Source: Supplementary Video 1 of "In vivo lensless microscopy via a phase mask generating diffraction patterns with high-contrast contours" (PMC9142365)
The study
The authors build a small microscope without lenses (Bio-FlatScope). A patterned phase mask sits over a camera chip, and a computer reconstructs the image from the recorded light pattern. They test it on fixed samples, mouse cortex, human lip and living Hydra.

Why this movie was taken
It is a test of live calcium imaging in a whole, unrestrained animal. A transgenic Hydra vulgaris expresses the calcium sensor GCaMP7b (EF1a promoter) in its ectodermal muscle cells; the signal, shown in grey, is brighter when calcium rises. The animal is in Hydra medium about 3–5 mm deep in a coverslip-bottomed dish, free to move, and is imaged through the coverslip with blue excitation from an optical fibre and microprism. There is a single panel, reconstructed computationally at one depth plane. The label says 15× speed; no clock is printed and the frame interval is not given here. Scale bar 200 µm.

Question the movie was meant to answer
What can be seen of the animal's position, body shape and muscle calcium signal over time with this lensless microscope?

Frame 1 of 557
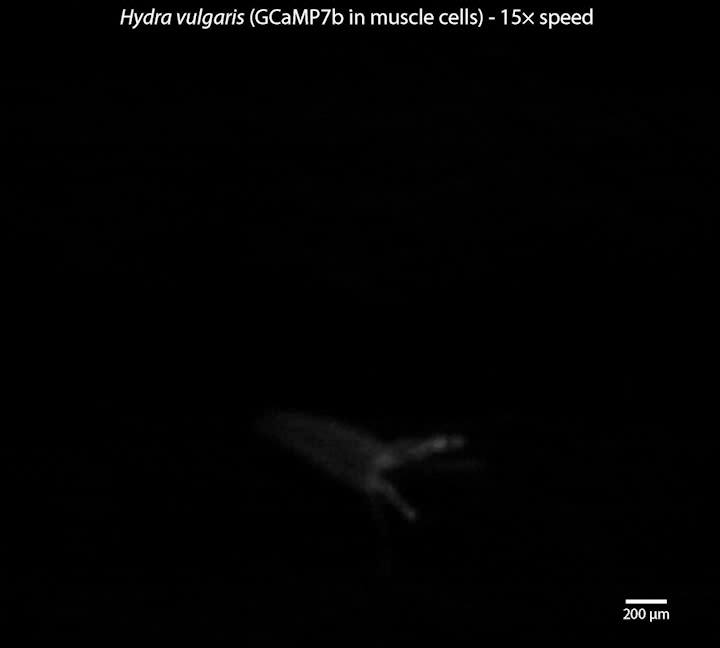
The Hydra is a two-layered tube, with a foot at one end and a mouth ringed by tentacles at the other. Its muscle is epithelial: ectodermal cells carry contractile fibres along the body axis and shorten the animal, while inner endodermal cells carry circular fibres that narrow and lengthen it. From other work, a diffuse nerve net starts the contractions, and calcium spikes spread between ectodermal cells through gap junctions, so the whole column can fire almost together. GCaMP7b here reports only the ectodermal share of that activity, and the movie asks whether calcium and posture can be followed together in an animal free to move.

At the start the ectoderm appears to be between bursts. The column, roughly 600–700 µm long, glows weakly and evenly, with no body-wide flash, and it is tapered rather than balled up, so it is not fully contracted. At least two tentacles extend from the wider head end, with fainter traces of others probably lying away from the reconstructed plane. The tentacles and their bases are brighter than the trunk, with a bead near one tip. That could be local calcium, thicker tissue or better focus; a single frame cannot separate these. The opposite, fading end is presumably the foot.

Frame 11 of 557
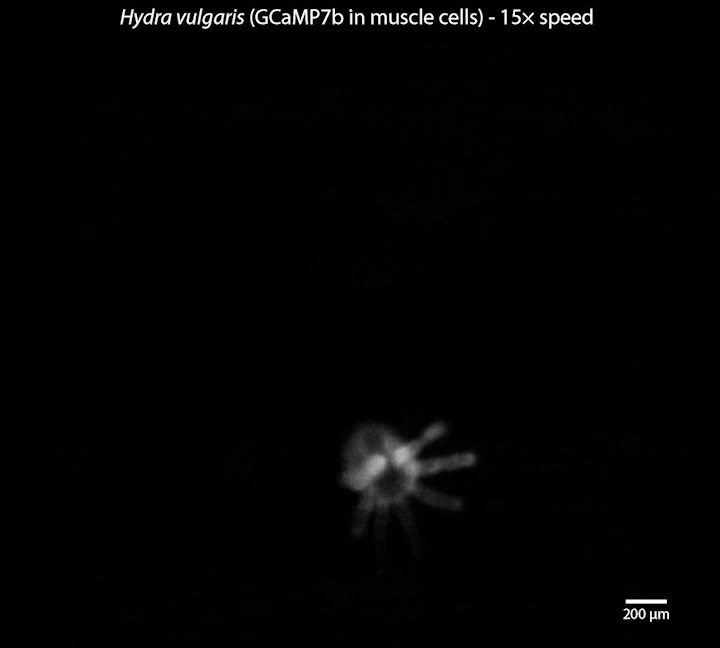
The Hydra is contracting: its ectoderm fires two body-wide calcium pulses while the column shortens and the head swings round, so the crown now faces the optical axis more directly. GCaMP7b signal roughly doubles in trunk and tentacles together over frames 2–4, eases, then jumps again over frames 8–10 as the crown turns into view. After the first pulse, while the animal is still side-on, the column goes from about 650 to roughly 530 µm and thickens; it then tips over and projects as a rounded body half the starting length or less, beside a dark oral centre ringed by tentacle bases.

Steep rises shared by trunk and tentacles, followed by shortening, are what synchronous ectodermal firing should produce. Recordings from other Hydra show such contraction pulses coming singly or in bursts (PMC8324302). An end-on column also looks short, and stacked tissue looks brighter, so tilt adds to the later shortening and probably to the second rise. Stronger shortening on one side could have bent the head over. The brightest thick rod is probably a tentacle folded over the trunk. Six others radiate outward, still extended, confirming that the earlier faint traces were tentacles out of plane.

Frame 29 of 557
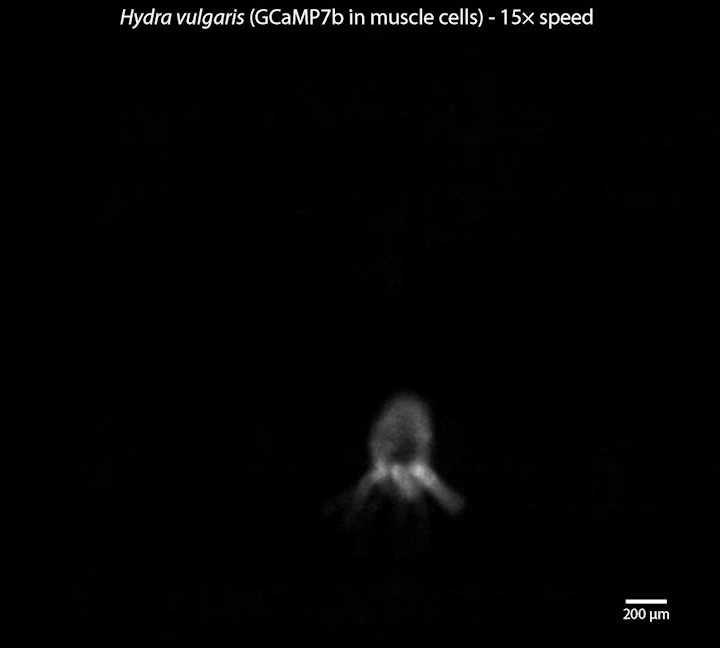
The Hydra's ectoderm fires two more body-wide pulses as the animal swings its head out of the viewing axis. GCaMP7b signal jumps across trunk, tentacle bases and tentacles in one step at frame 16, decays smoothly, then rises by about 70% over frames 27–29. The second of these comes with little change of posture, so focus alone explains it poorly. With the pulses of the previous interval this makes a burst of at least four, first about six or seven frames apart and then thirteen. The side-lying tentacles also shorten somewhat around the first jump, which suggests that tentacle muscle joins in.

The crown is now seen nearly side-on and the dark oral centre is lost. The column stands out as a smooth oval about 430 µm long, with brighter edges around a dimmer middle, as expected of a tube with labelled ectoderm around an unlabelled cavity. It is wider as well as shorter than the starting 650 µm column, by about what constant volume predicts, so the shortening is mostly real. Uneven tension in the longitudinal fibres probably steers the turn.

The bright rod folded over the trunk swings outward, confirming it is a tentacle, while another foreshortens into a bright spot as it turns end-on, so that spot need not mean extra calcium.

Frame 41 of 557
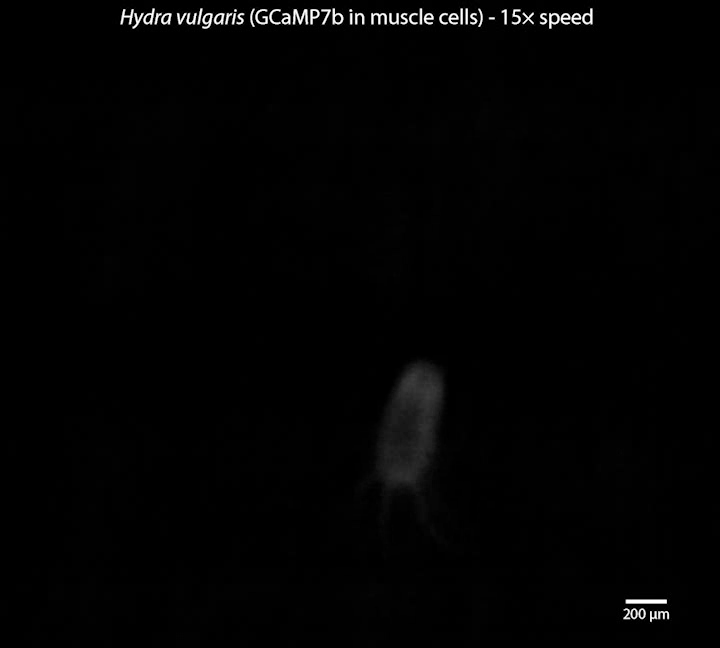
The Hydra is relaxing and extending. Its column grows steadily from about 430 to 630 µm, with the presumed foot end and the head moving apart, while GCaMP7b signal decays smoothly from the last pulse. The tentacle bases lose their brightness first, then the trunk dims more gradually; the tentacles become longer and thinner before fading. This fits falling calcium releasing the longitudinal ectodermal fibres after the opening burst. Endodermal circular fibres, unlabelled here, may help by squeezing the fluid-filled cavity to lengthen the tube.

The column narrows by about a seventh, close to the sixth that constant volume predicts, so most of this is true elongation, with at most a small share from levelling into side view. Stretching spreads the sensor over more area, and defocus probably adds to the fading of the tentacles, so the dimming cannot be read as calcium alone, although its smooth decay is what a calcium transient would leave.

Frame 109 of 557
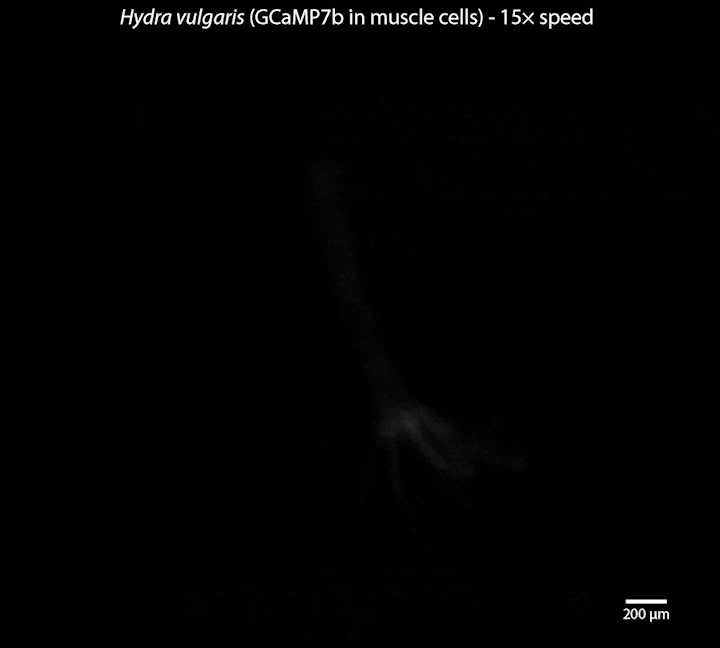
The Hydra extends into a long, thin tube as its longitudinal ectodermal muscle stays relaxed. The column grows from about 630 to 1,400 µm, quickly at first, then levelling off, while its width falls by nearly half and GCaMP7b signal in the trunk fades without a new pulse. Narrowing matches constant volume up to about 1,100 µm, so this is mostly true elongation. It then exceeds that prediction, probably because the column tilts out of plane and its real length is underestimated. Unlabelled endodermal circular fibres probably squeeze the cavity to drive the extension, and stretching or defocus may add to the dimming.

During most of the extension the head stays nearly in place and the presumed foot moves away, so the foot is probably not firmly attached.

Once elongation slows, the column slants and the tentacle bases brighten, strongest on one side, then dim as several tentacles splay to that side. The trunk neither brightens nor shortens with them. This suggests local activity in head and tentacle muscle, separate from a body-wide contraction burst; tentacle-only pulses are known from other recordings (PMC8324302). Tentacles turning end-on or into focus could contribute.

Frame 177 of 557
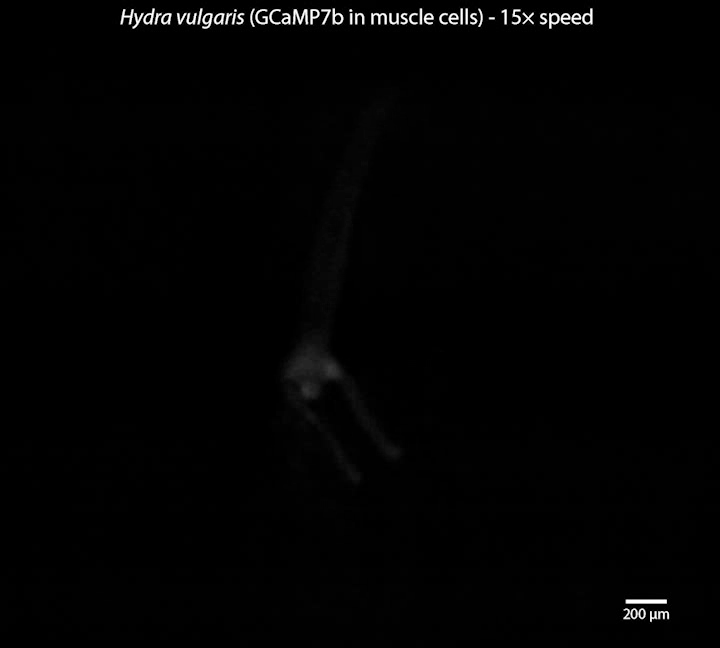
The Hydra's ectoderm fires a single body-wide pulse in a column that otherwise stays relaxed, swings and bends. Over two frames (143–144) GCaMP7b signal more than doubles along the whole trunk from crown to foot end, and doubles in the crown, then decays smoothly over the following frames with little displacement. That form, without a matching move, points to calcium rather than focus; isolated contraction pulses are known in Hydra from other work (PMC8324302). Two tentacles draw back at the same moment. The column's visible length had reached about 1,600 µm and drops to about 1,350–1,400 µm in the next ten frames, but its width hardly changes. Tilt therefore explains the drop better than contraction, and one pulse seems too little to shorten the stretched trunk strongly.

The column bows, then straightens with its slant reversed. The presumed foot swings one way and the head shifts several hundred micrometres the other, supporting my earlier view that the foot is not firmly anchored. Uneven tension could produce the bow; drifting or pivoting could add to the swing.

The tentacles also work separately. One brightens and thickens along a short stretch as it lifts, which fits local contraction, though overlap could contribute. Later two swing forward as the head brightens around two compact spots, probably tentacle bases or tentacles seen end-on.

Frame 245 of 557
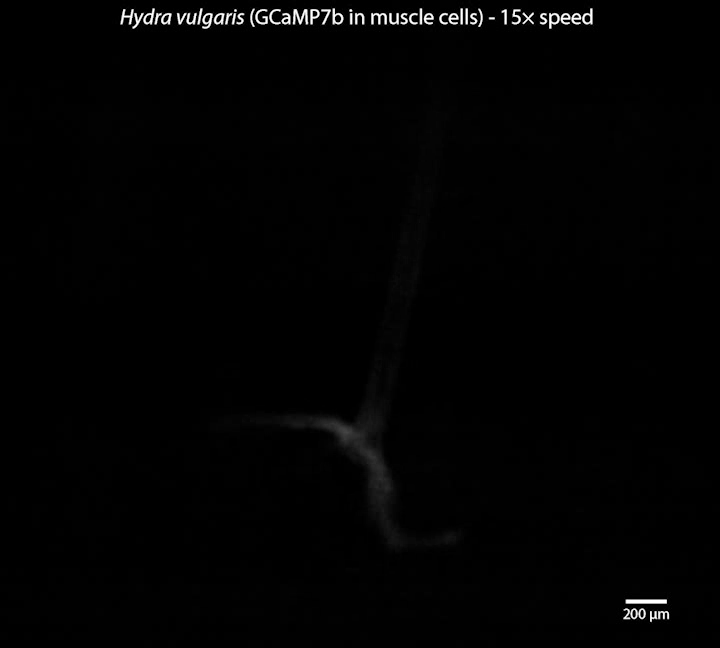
The Hydra keeps its longitudinal ectodermal muscle relaxed and stretches further, while the loose animal swings like a rod. The column lengthens from about 1,300 to at least 1,800 µm as the foot end sweeps sideways by more than a millimetre, with the head shifting far less. It then swings back faster, its visible length settling near 1,600 µm, and the head is displaced several hundred micrometres. The column stays nearly straight, so pivoting or drift explains this better than bending by one-sided contraction; tentacles pushing on the dish could also contribute.

GCaMP7b signal in the head and tentacles fades during the outward swing, and the two compact spots disappear. On the return, the crown and tentacle bases brighten while the trunk stays dim. Two tentacles end up longer than before, reaching in opposite directions, one hooked at its far end. Brightening with extension argues against strong tentacle contraction, so return to focus or overlap probably contributes, although local calcium could accompany the hooking. No body-wide burst appears.

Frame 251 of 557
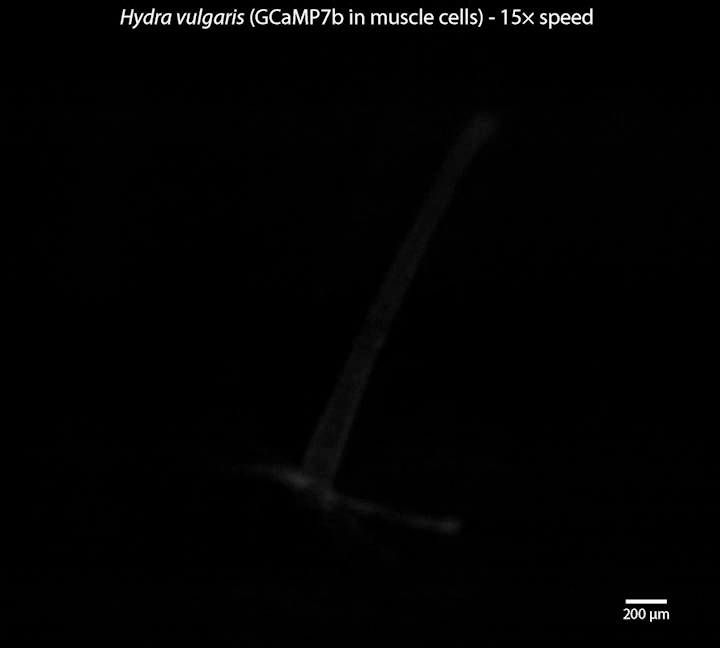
The Hydra's ectoderm fires a body-wide pulse while the column is still fully extended. In one step at frame 246, GCaMP7b signal more than doubles along the trunk and rises in the crown and tentacles; it then decays over the next five frames. The same abrupt rise and decay marked the isolated pulse seen a hundred frames earlier. A move into the sharpest plane could add to the rise as the loose animal shifts a few hundred micrometres headward, but it would not readily brighten the whole tube in a single step.

The pulse produces no marked shortening. The foot end re-emerges and the column measures about 2,000–2,100 µm, so the earlier 1,600 µm was an underestimate caused by the foot fading from view. One pulse may add too little tension to overcome the stretched tube.

The "hooked" tentacle forks into two, so the hook was probably partly an overlap. One of the pair fades, while the other straightens with its tip nearly fixed as the head moves. That tip may be touching or stuck to the dish, perhaps a pivot or anchor that pulls the head; passive drift around it would look similar.

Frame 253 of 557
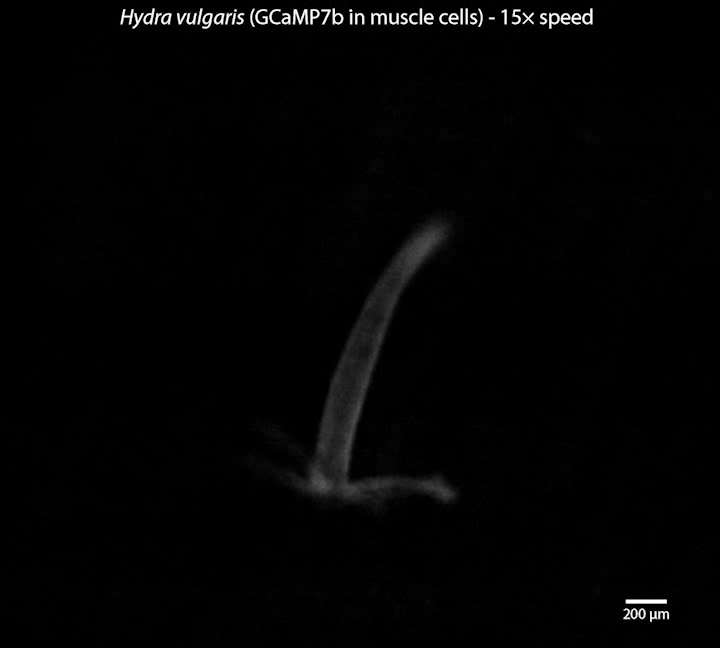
The Hydra has begun a rapid, body-wide contraction, the first full one from an extended column. GCaMP7b signal jumps in the trunk and crown together in the first step, about six frames after the previous pulse, and stays raised as the column shortens from about 2,000 to 1,450 µm within two frames. This abrupt coupling of calcium and shortening is what synchronous firing of the ectodermal muscle should produce, probably driven by the nerve net and spread through gap junctions. Coming so soon after the first pulse, the second may add to tension already building. The middle of the column widens by more than a third, more than constant volume alone predicts, so the shortening is mostly real rather than foreshortening; better focus may add to the brightening.

The foot end does most of the moving, drawn toward a nearly stationary head, which confirms that it is free. The column also bows and the foot end brightens last, suggesting uneven tension, although its turning toward the optical axis could look similar. The long tentacle brightens and arches with its forked tip nearly in place, keeping tip attachment plausible.

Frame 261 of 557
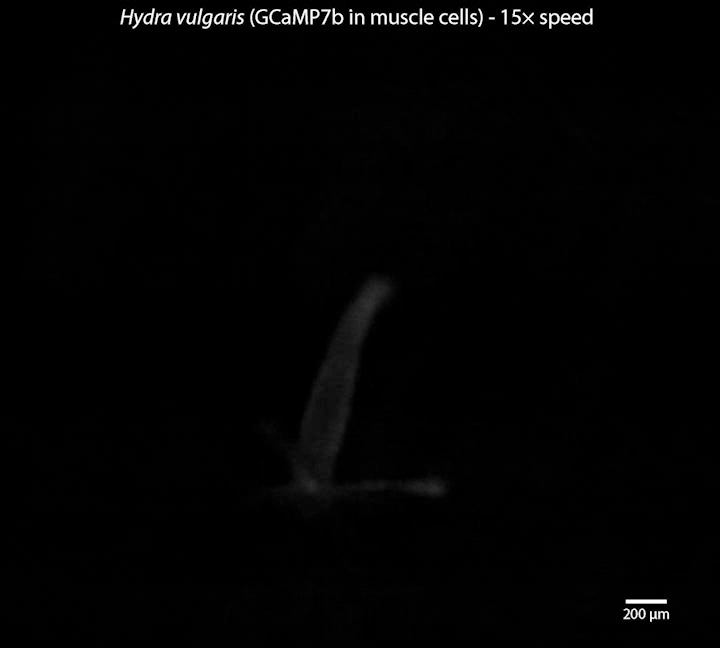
The Hydra finishes this contraction as its ectodermal calcium is already falling. The column shortens quickly from about 1,450 µm, then levels off near 1,100 µm. Its middle widens by roughly an eighth, close to what constant volume predicts, so this part is mostly true shortening rather than tilt.

GCaMP7b signal in the trunk and crown falls soon after the previous frame, while shortening is still under way, and keeps falling once the length holds. That order suggests firing has stopped or slowed while the longitudinal fibres still hold tension, with no re-extension yet. Some defocus may add to the dimming, although the trunk edges remain visible. The foot end stays bright longest and dims as its bend eases, which could mean later calcium decay there or simply turning away from the optical axis.

The long tentacle flattens from an arch into a straight line and its fork closes, as the head shifts slightly away from a nearly fixed tip. It is probably being pulled taut, consistent with tip attachment.

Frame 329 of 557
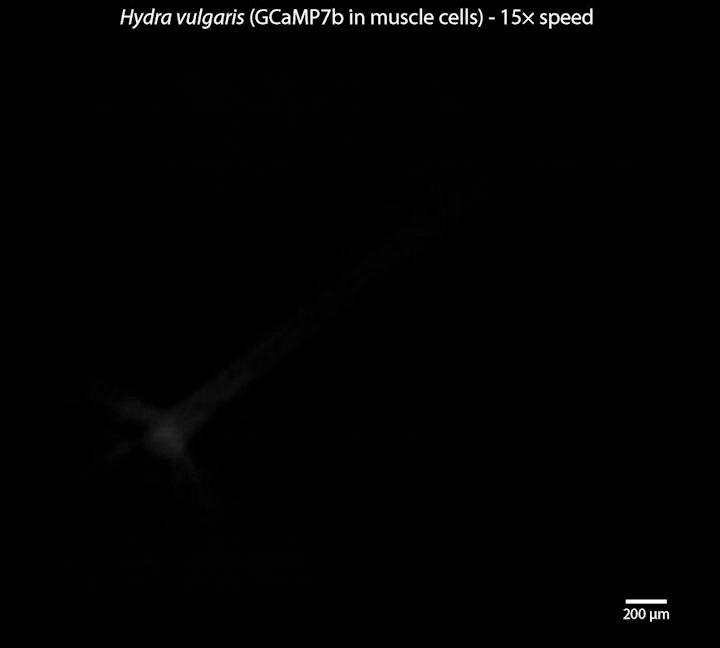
The Hydra relaxes after the contraction and re-extends. The column lengthens from about 1,100 to 1,900–2,000 µm, fast at first and then slowing, while its middle narrows by roughly 40%, at least as much as constant volume predicts, so most of this is true elongation. At first the foot end moves away from a nearly stationary head as GCaMP7b signal keeps falling, consistent with calcium clearing and letting the longitudinal fibres yield, probably with help from unlabelled endodermal circular fibres.

The head then vanishes while the foot end stays faintly visible; when the crown returns bright, the foot end is the fainter one. This reversal suggests tilting through focus more than a calcium burst, and the column does not shorten with it.

The long tentacle's tip stays put until it fades; the head reappears about 500 µm away with tentacles splayed and no long tether, so the tip probably released. Last, the foot end swings about 800 µm while the head moves far less, as if the loose animal pivots near its head.

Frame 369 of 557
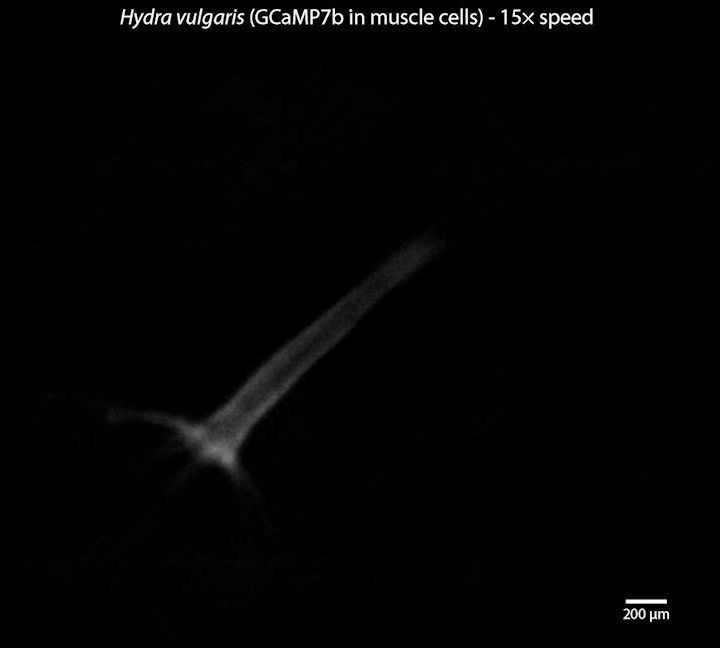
The Hydra fires an isolated calcium pulse while extended and then, about fifteen frames later, begins a second body-wide contraction. At first the foot end fades and the visible column seems to shrink from about 1,900 to 1,150 µm without thickening, which is mostly tilt through focus. Over frames 352–353 GCaMP7b signal more than doubles along the trunk and rises in crown and tentacles in place, then decays slowly. The column does not shorten with it: it becomes easier to see and measures about 1,400 µm, then about 1,700 µm as the animal swings back toward the plane. As with the earlier isolated pulses, one event seems too little to pull a stretched trunk in. Two bright spots sharpen at the crown with tentacles leaving them, which supports reading the earlier compact spots as tentacle bases.

In the last two frames, GCaMP7b signal rises sharply along the trunk and crown together, including the foot end, while the column shortens to about 1,450–1,500 µm and widens by about a third. The foot end is brighter as it draws toward the head, so fading cannot explain this shortening. Synchronous ectodermal firing probably drives it, although return to focus may add to the widening and brightening. The slight bow suggests uneven longitudinal tension.

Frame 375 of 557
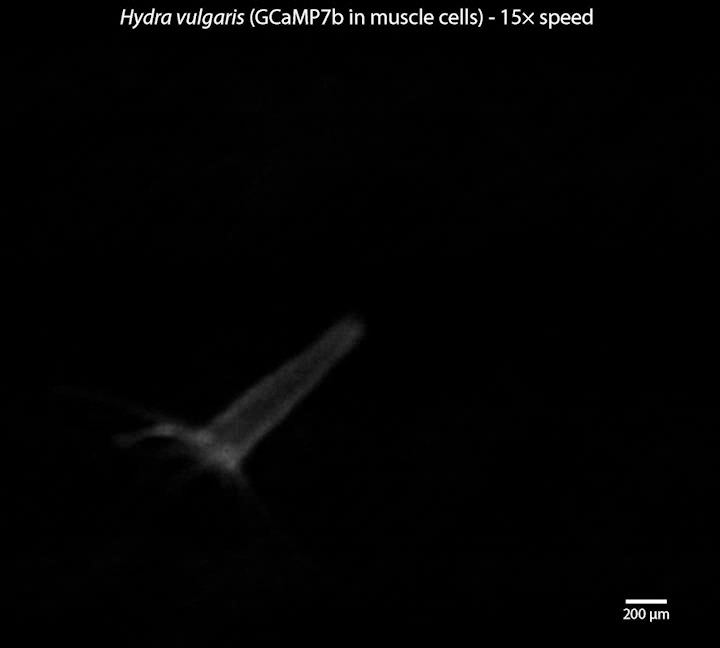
The second contraction is real: the Hydra keeps shortening by pulling its foot end toward a nearly stationary head. The column goes from about 1,450–1,500 to 900–950 µm, slowing slightly but not yet levelling off, so it is already shorter than after the first contraction. Its middle widens by about a quarter, close to constant volume, so most of this is true shortening rather than tilt.

GCaMP7b signal in the trunk and crown falls from the start, without another visible flash. The same lag followed the first contraction: ectodermal calcium seems to peak early, while tension in the longitudinal fibres outlasts it. Some defocus may contribute, but the trunk walls stay distinct and the foot end becomes better defined. The earlier bow straightens, suggesting more even tension.

One tentacle brightens last along a short, bent stretch near the crown while the trunk stays dim. Local contraction is possible, but turning into focus or overlap could look the same.

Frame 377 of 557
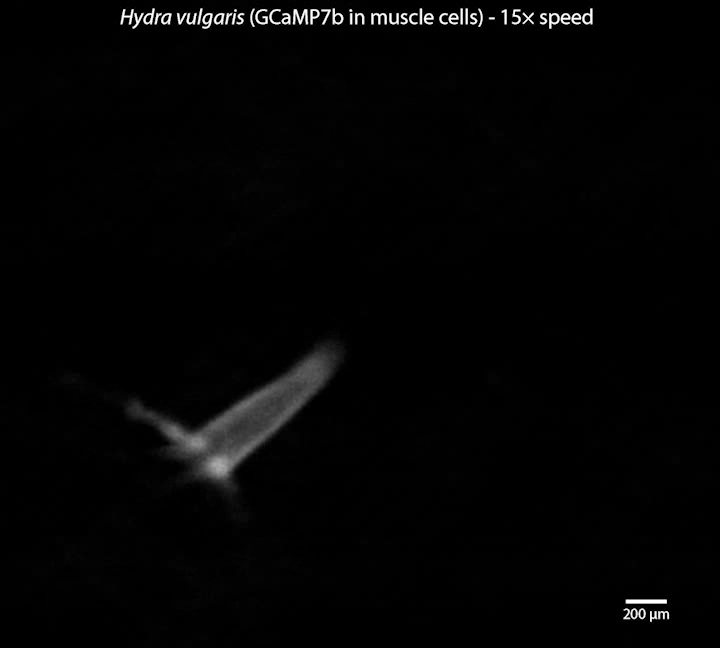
The Hydra's ectoderm fires again before the column has relaxed, so this second contraction looks like a burst of at least two calcium pulses. GCaMP7b signal changes little in the trunk at first, then jumps in a single step along both trunk walls, the crown and tentacle bases, and toward the foot. The column keeps shortening throughout, from about 900–950 to 800–850 µm, and widens slightly. From other work, Hydra contraction bursts are trains of nerve-net-driven spikes; repeated pulses would add tension before the longitudinal fibres let go. My earlier view of one early calcium peak with outlasting tension was therefore too simple for this contraction.

The trunk walls were already distinct before the jump, so focus alone is a weak explanation. The bent tentacle straightens into a shorter, thicker rod with a bead at its end, and another tentacle's visible length shrinks, suggesting that tentacle muscle joins in, though tilt could contribute. The column bows slightly again, consistent with uneven tension.

